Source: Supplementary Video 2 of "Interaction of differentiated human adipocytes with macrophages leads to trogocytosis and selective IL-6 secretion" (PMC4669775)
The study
The authors coculture human macrophages, derived from blood CD14+ monocytes, with human adipocytes differentiated in culture, either from subcutaneous fat precursor cells or from the SGBS preadipocyte line. They study direct contact between the two cell types and the cytokines released.

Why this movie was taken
To follow the coculture live. Macrophages were layered on adipocytes at a ratio of 5 : 1. Adipocytes are described as much larger than macrophages and contain lipid droplets. Grey appears to be transmitted light; blue is presumably Hoechst 33342 (DNA). The methods say adipocytes were stained with Hoechst and Nile red (lipid), but no red is visible in the frames supplied; separate Hoechst staining of macrophages is not mentioned. Single panel, widefield microscope, 37 °C-type incubation chamber; one image every 5 min for 15 h, which fits the 180 frames. Scale bar 0.1 mm. Unsure: the file has no descriptive caption, the text cites only Video 1, and the adipocyte source and any extra treatment are not given.

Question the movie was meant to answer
How do macrophages and adipocytes behave towards each other over time, and does either cell type change?

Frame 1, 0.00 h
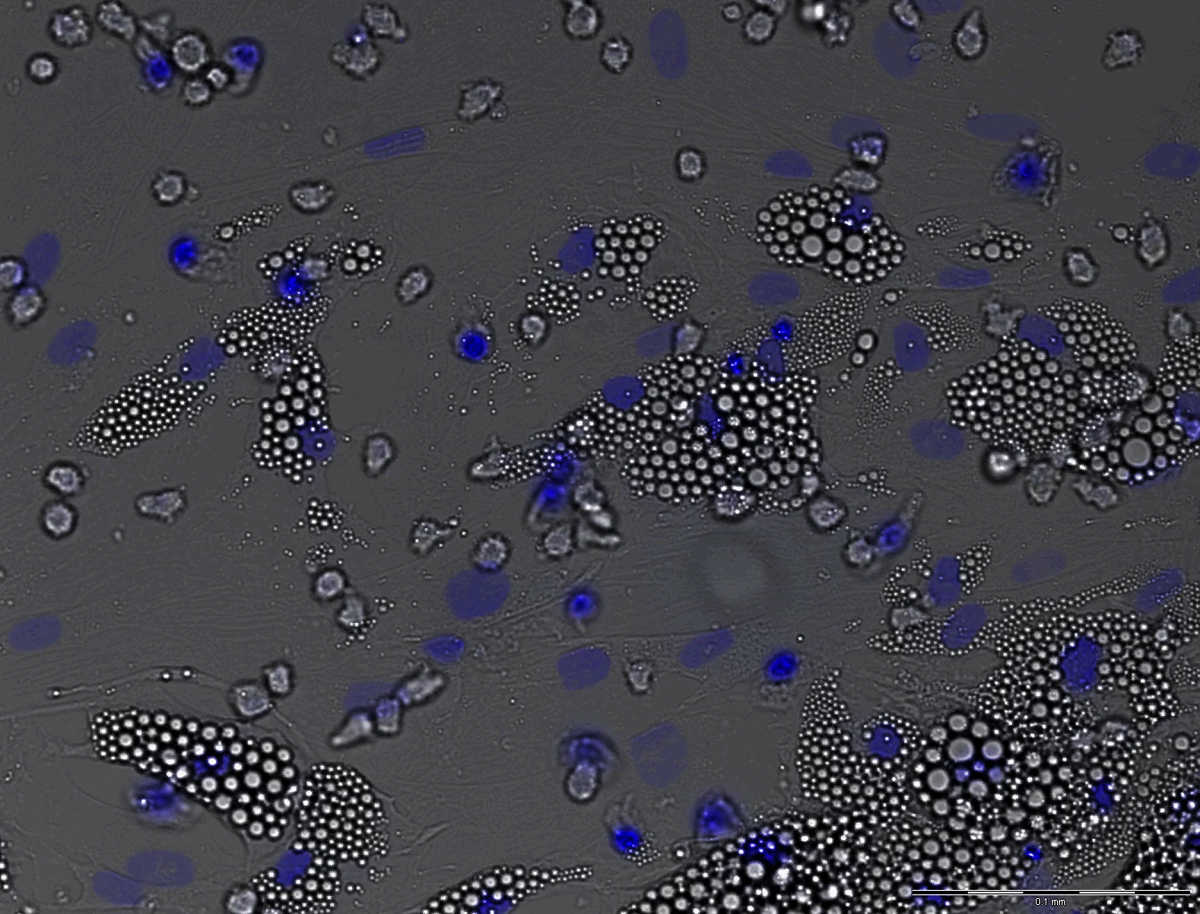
Human adipocytes differentiated in culture share a dish here with monocyte-derived macrophages. The adipocytes store triglyceride in many separate droplets, which refract strongly in transmitted light. Droplet size varies between neighbouring cells, from fine grains to spheres about 10 µm across, so the adipocytes have probably matured unevenly, and none has reached the single large droplet of adipocytes in fat tissue. Large, pale, oval nuclei in flat cells with little or no lipid probably belong to precursors that did not differentiate.

The macrophages are the small, granular cells, roughly 10–15 µm across. Most show no Hoechst signal, as expected if only the adipocyte layer was stained. Small, intensely stained nuclei, some surrounded by ragged material, may belong to dying cells with condensed chromatin, or to macrophages that took up dye; one frame cannot decide.

In obese fat tissue, macrophages gather around dying adipocytes and take up their lipid, while cytokines pass between the two cell types. This coculture asks what direct contact does to each.

At the start, most macrophages are rounded or only slightly elongated and scattered, as if recently settled. A few already touch adipocyte margins, but whether they migrated or landed there is unknown. Most adipocytes have intact-looking, tightly packed droplet fields.

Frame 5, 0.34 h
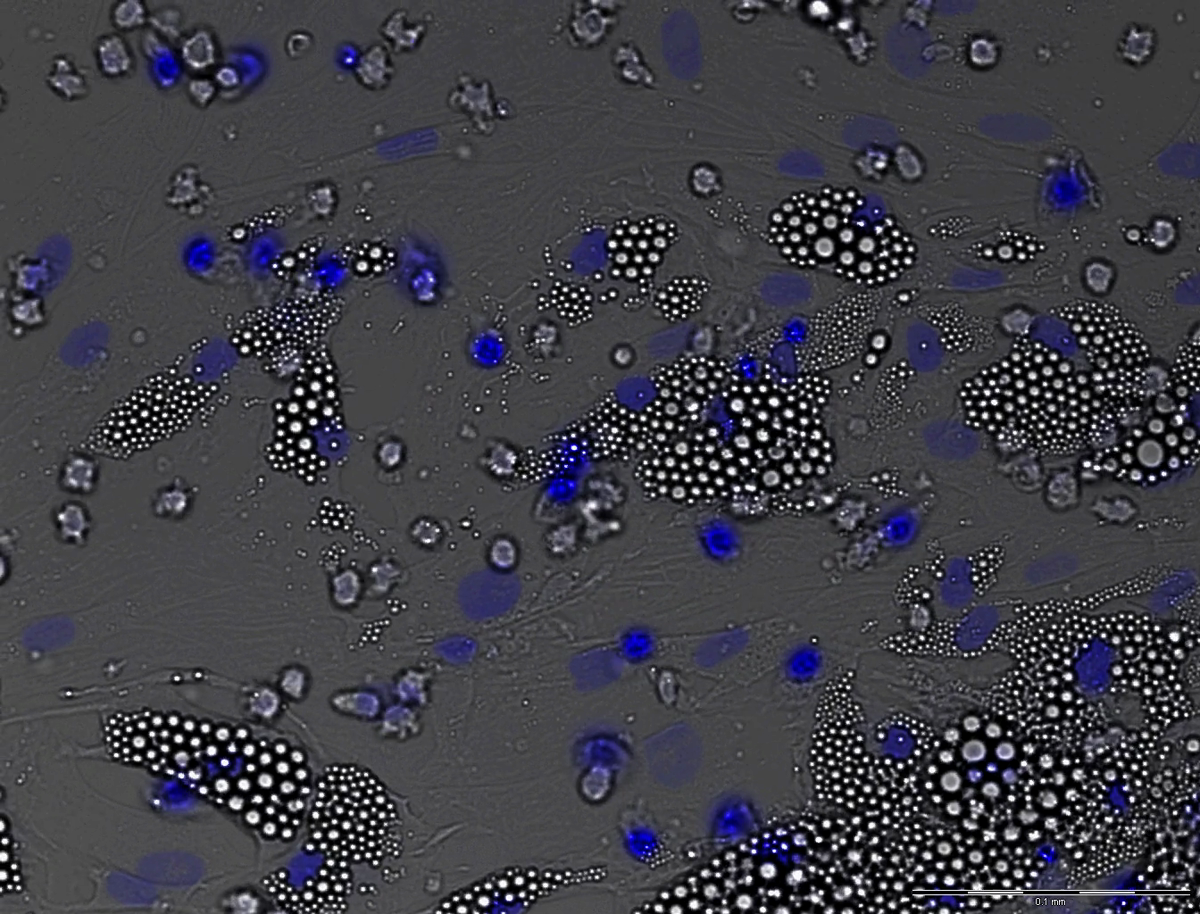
The macrophages are probing their surroundings with their surfaces more than travelling. Within 20 minutes several smooth or elongated cells become lobed or star-shaped, including one at the tapered end of the central adipocyte, which shortens from a spindle into a ruffled, rounded cell yet stays in contact. Local actin assembly probably drives these protrusions while adhesions form and release. Most macrophages move less than a body length, so directed migration toward fat is not yet evident.

Some intensely Hoechst-stained cells are only loosely attached. One in the open area shifts by about 20 µm, mostly within five minutes, without visible spreading, and others appear abruptly between or over attached cells. They probably drifted or settled in from the medium, which favours detached, perhaps dying cells over macrophages slowly taking up dye, but does not prove death.

The adipocytes keep their droplet number and packing; their crisper droplets reflect focus, not lipid change.

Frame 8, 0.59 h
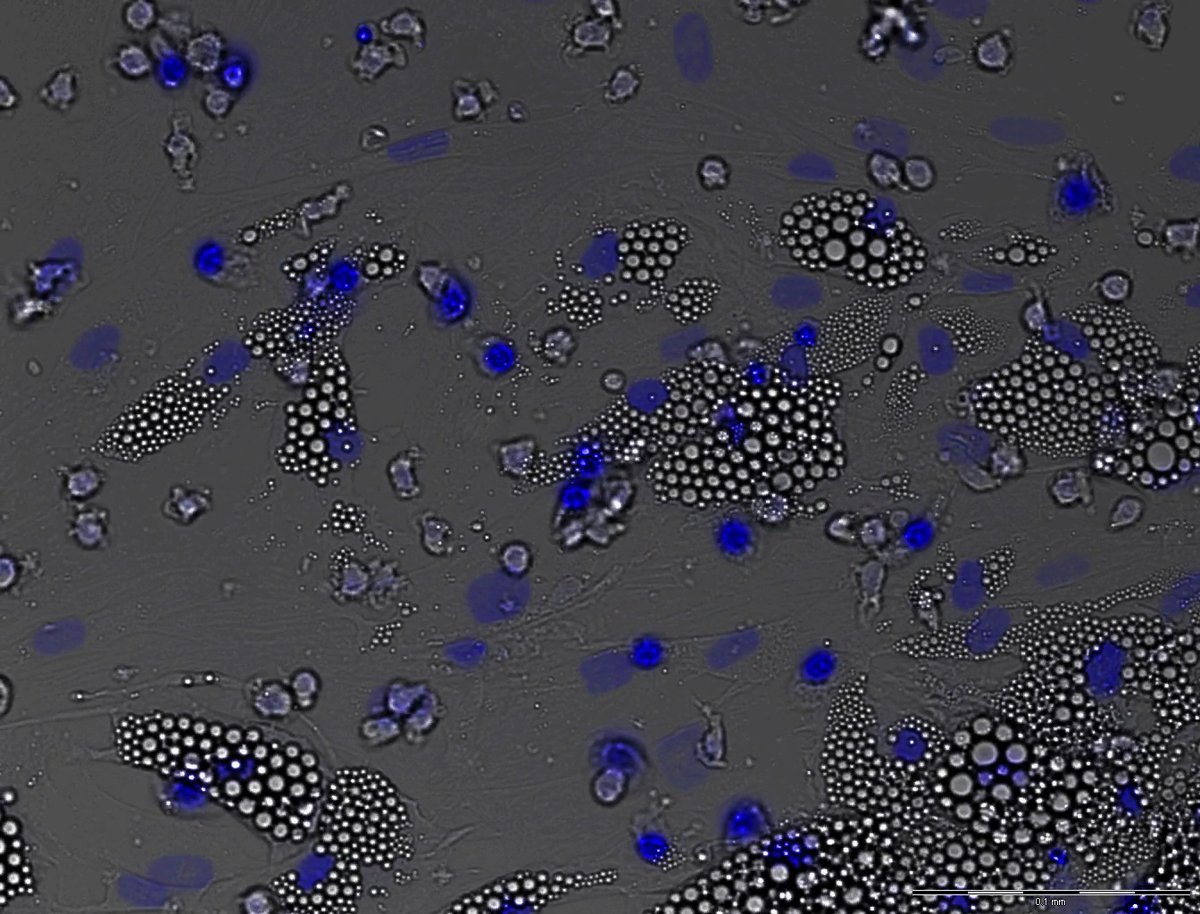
Some macrophages have gone from probing in place to crawling, although not consistently toward fat. Several rounded or star-shaped cells become elongated or crescent-shaped, which suggests actin-driven protrusion at one side and contraction at the other. A macrophage in the open area between adipocytes travels about 20 µm in 15 minutes, and another near the upper adipocytes moves roughly 15 µm away from their lipid, mostly in the last 10 minutes. Others stretch against droplet-rich margins, so contact may come from local searching and then adhesion. Chemoattraction is still unproven.

A strongly Hoechst-stained cell swings around a macrophage within five minutes, then the two stay paired. The macrophage has probably tethered it, but no engulfment is visible. Macrophages beneath the central adipocyte gather into a tighter, ruffling cluster beside stained nuclei; debris uptake is possible but unresolved.

The adipocytes keep their outlines and droplet arrangement; their duller droplets reflect focus, so there is no evidence of lipolysis.

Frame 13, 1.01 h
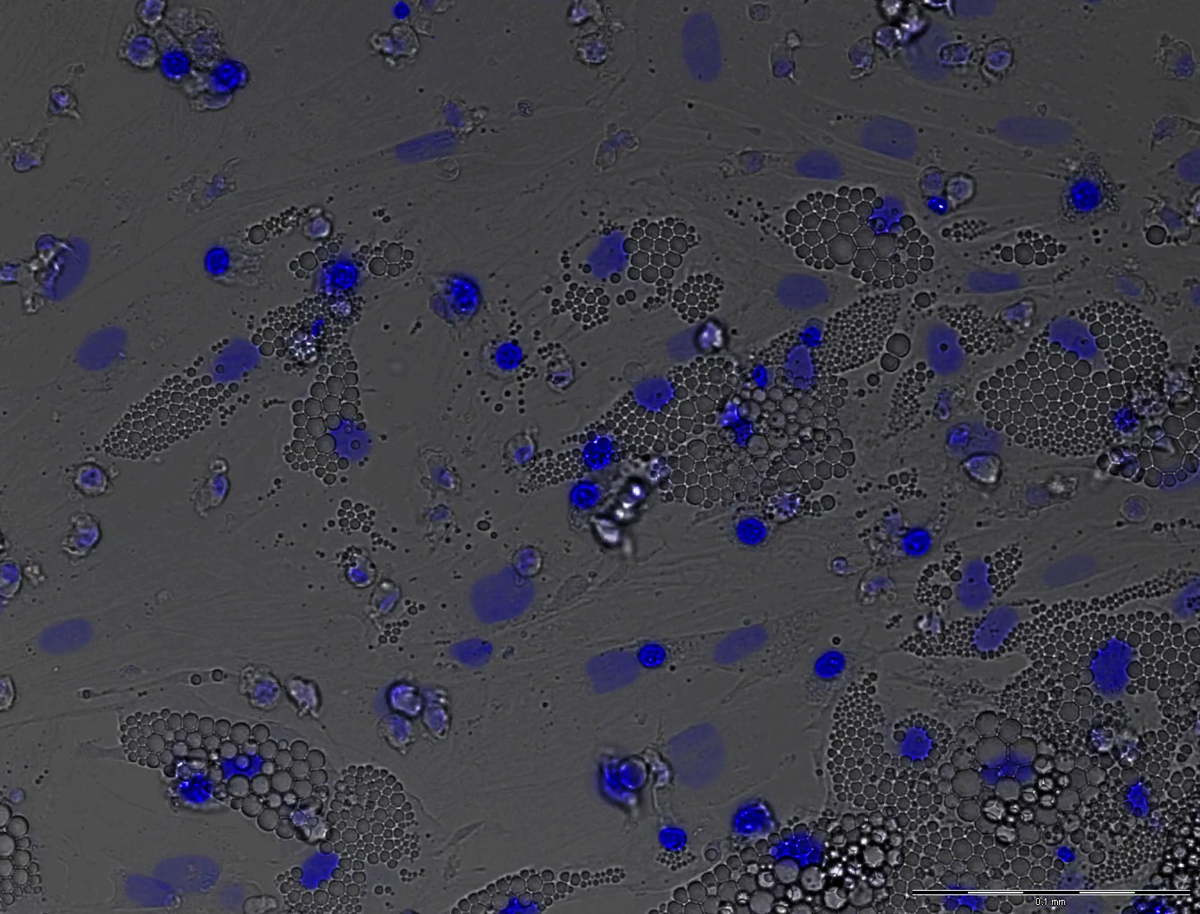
Macrophages are now gathering around strongly Hoechst-stained cells more clearly than around intact adipocytes. In the open area below the central adipocyte, a macrophage crawls roughly 20 µm within about 10 minutes to join another macrophage already paired with a stained cell. The three then keep shifting against each other as a tight, ruffling group. Macrophages also close in around two stained cells in the upper-left group. This resembles recognition of dying cells, perhaps through exposed phosphatidylserine, but neither death nor completed engulfment is shown, and chance contact followed by adhesion remains possible.

Other stained cells hold their positions, and some have granular cytoplasm beside a compact nucleus, so my earlier "drifting, detached" reading does not fit them all. Many macrophages now show faint nuclear Hoechst. They have probably picked up residual dye, although focus also affects how clearly it appears.

The adipocytes keep their droplet packing even where macrophages climb onto them. Their droplets turn from bright to thinly outlined across the dish because of focus, so lipid loss is not evident.

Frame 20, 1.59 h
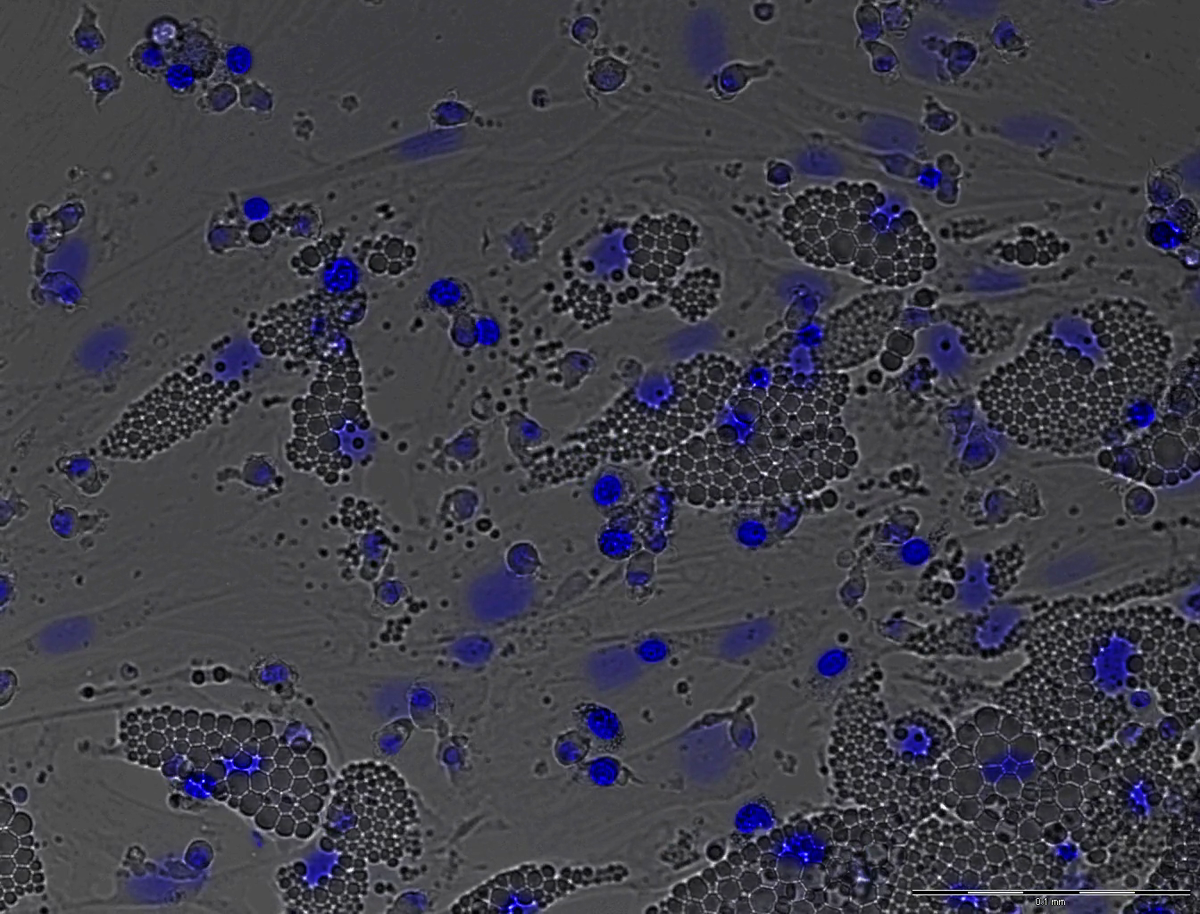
Some strongly Hoechst-stained cells are mobile, so at least part of this population may be living macrophages rather than corpses, which weakens my recognition-of-dying-cells reading. One near the upper adipocytes, with ragged, granular cytoplasm, stays almost still until 1.34 h, then covers roughly 30 µm in 15 minutes to meet macrophages at the field edge. Another makes a similar late move into a macrophage group beside small droplets. They may crawl themselves or be pulled by attached neighbours.

In the open area, a second stained cell leaves a small droplet patch and joins the existing stained cell and its macrophage. Below the central adipocyte, two stained cells shift away from the tapered end with their ruffling neighbours as the pile loosens into separate cells. A nearby macrophage trio also spreads apart, so contacts are reversible, probably through changing adhesion and actin-driven traction.

The adipocytes keep their droplet packing and outlines; darker droplet interiors reflect focus. Macrophages touch them, but no lipid transfer is visible.

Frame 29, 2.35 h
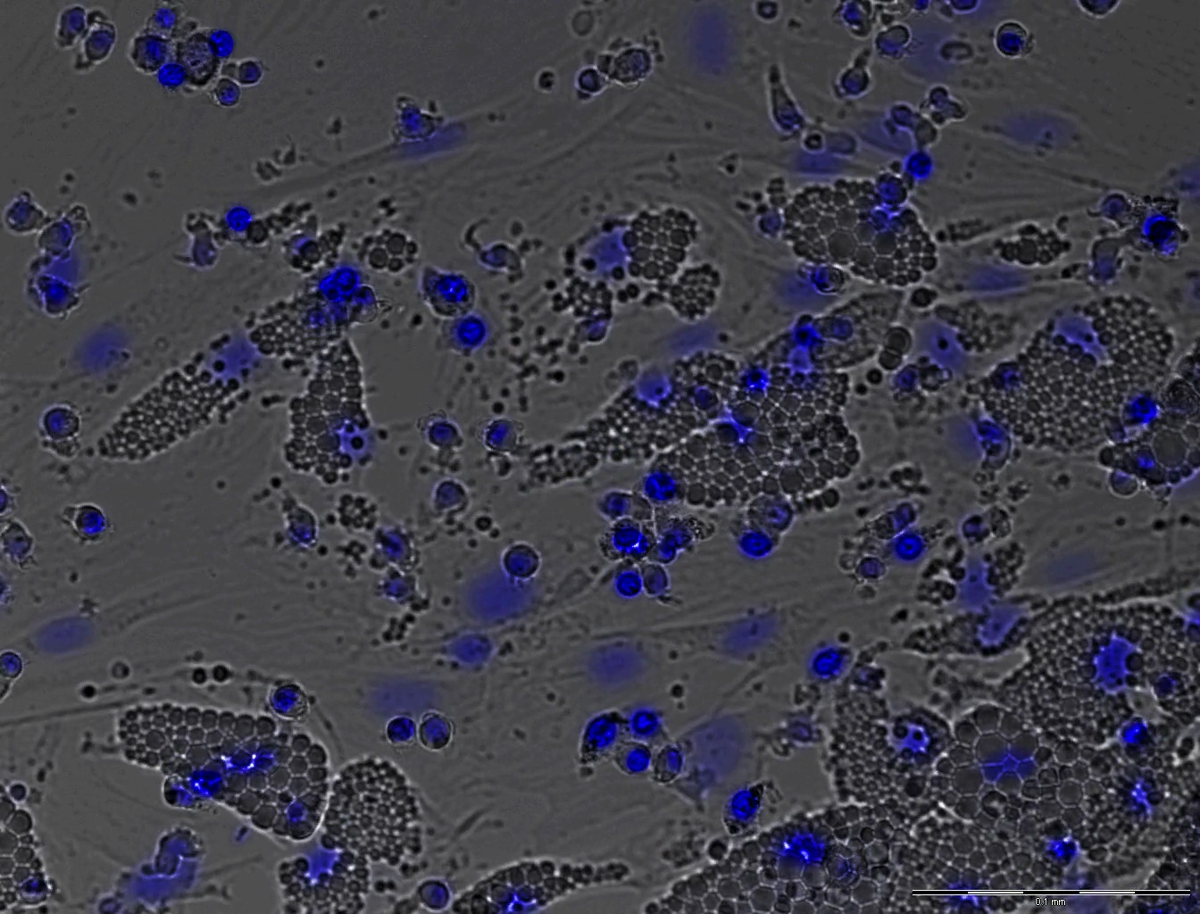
Macrophages are now crawling fast enough to cross between groups, and the strongly Hoechst-stained cells keep acting as gathering points. Near the lower-left adipocytes, one macrophage stretches into a long, thin form with a trailing tail. It crosses roughly 50 µm in about 15 minutes, and by 2.01 h a cell, probably the same one, has reached the stained group in the open area. Its leading edge probably advances by actin polymerisation while the rear adhesions release late.

A smooth, compact stained cell stays still until 1.84 h, then shifts about 25 µm to join the pile below the central adipocyte. A macrophage extends from that pile and touches it, so it may have been pulled in. By contrast, a granular stained cell beside the large adipocyte mass leaves its rounded form for a pointed one, which suggests a living cell. The stained population is therefore probably mixed.

More macrophages touch the upper adipocyte's margins, but its droplets stay packed. Neither engulfment nor lipid loss is visible.

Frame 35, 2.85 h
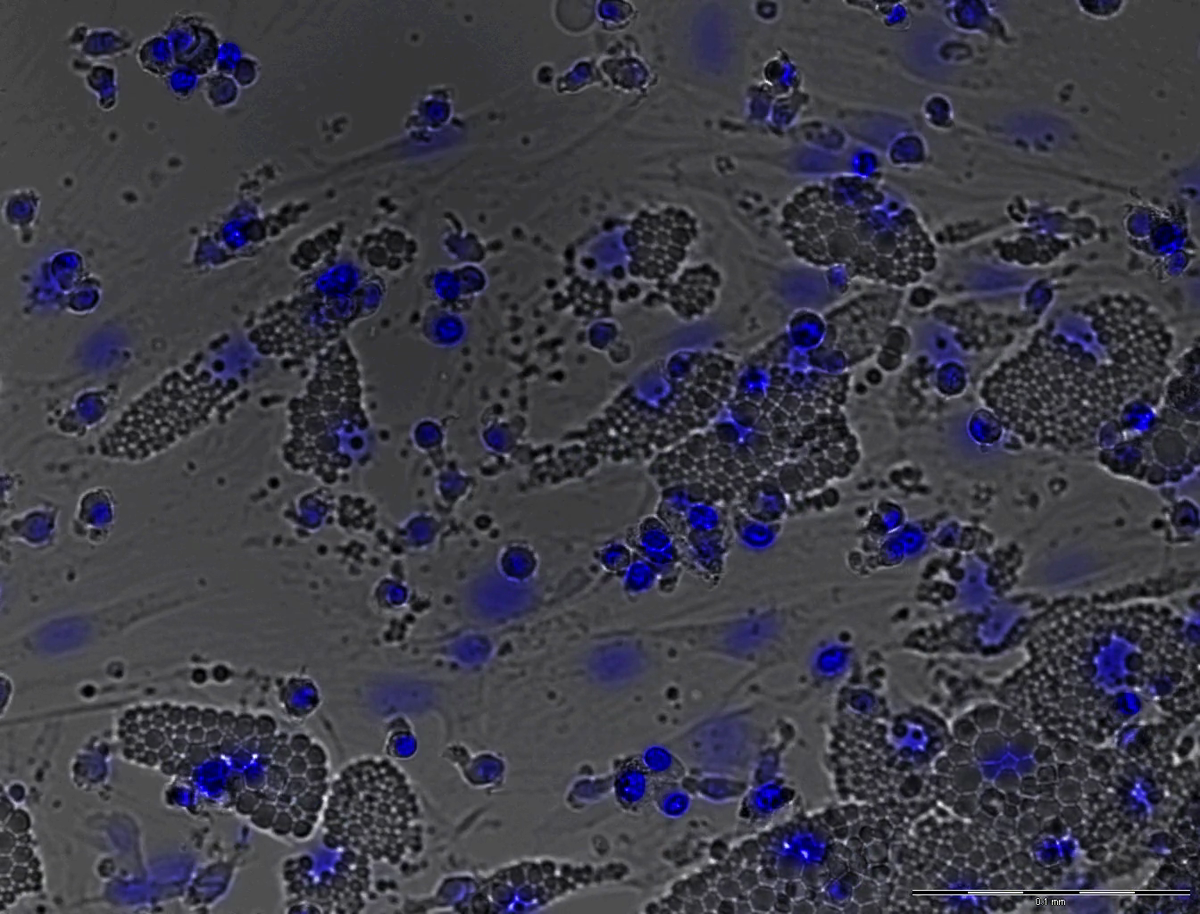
Macrophages are rearranging their contacts rather than building stable clusters. Below the central adipocyte, the pile shifts against the fat cell's lower margin and closes the gap to the nearby stained cells. In the open area, the compact stained group instead loosens, and a stretched macrophage bridges it to a granular stained cell. A pair near the lower-left adipocytes also separates by about 20 µm, so adhesion is probably being overcome by actomyosin traction.

Between the upper adipocytes, an apparently single ragged, stained cell resolves into a compact stained cell and a paler macrophage side by side. Ragged cytoplasm around a bright nucleus can therefore be an overlapping macrophage, so I leaned too heavily on that texture as a sign of life. The compact stained cell just below barely moves, and macrophages nearby do not engulf it.

Many macrophages now show distinct nuclear Hoechst, probably through dye transfer, although focus contributes; staining cannot reliably identify cell type or death. Adipocyte droplets remain packed despite these contacts.

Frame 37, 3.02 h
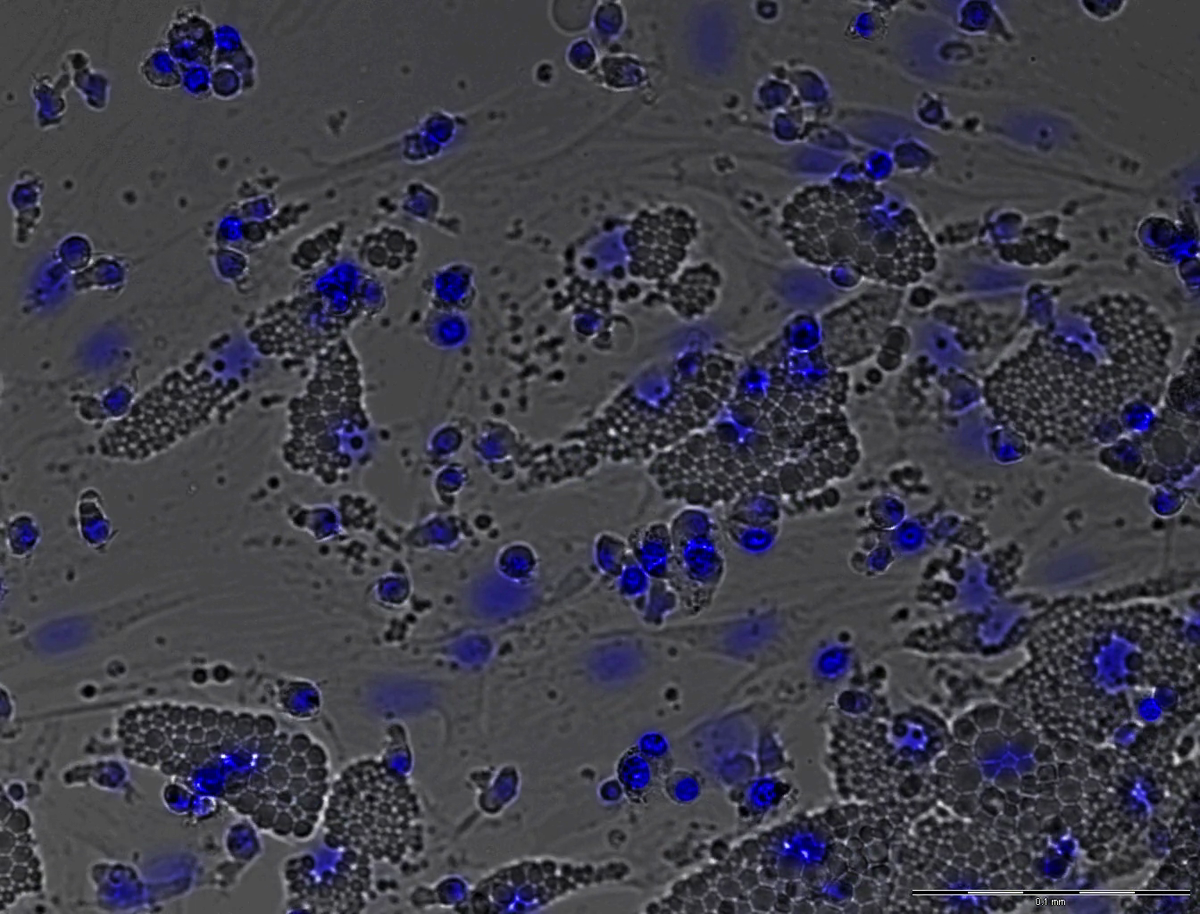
Macrophages are forming and breaking contacts within minutes, with adipocytes and stained cells alike. In the gap between the left and central adipocytes, the macrophage beside the upper strongly stained cell stays next to it until 2.93 h, then overlaps it so closely that the two share one ragged outline. This could be the start of engulfment, but widefield imaging cannot separate wrapping from climbing over, and the compact stained cell just below is untouched. A neighbouring macrophage stretches out and crawls about 20 µm away, leaving a thin tail, so stained cells do not hold every macrophage nearby.

The macrophage at the central adipocyte's tapered tip throws out a thin, curved sheet at 2.93 h and withdraws it by 3.02 h, probably through rapid actin assembly and retraction during surface sampling. In the lower left, another moves about 20 µm to the fat margin, mostly in the first five minutes. The macrophage bridge in the lower open area is no longer evident.

Adipocyte droplets remain packed, even at contact sites.

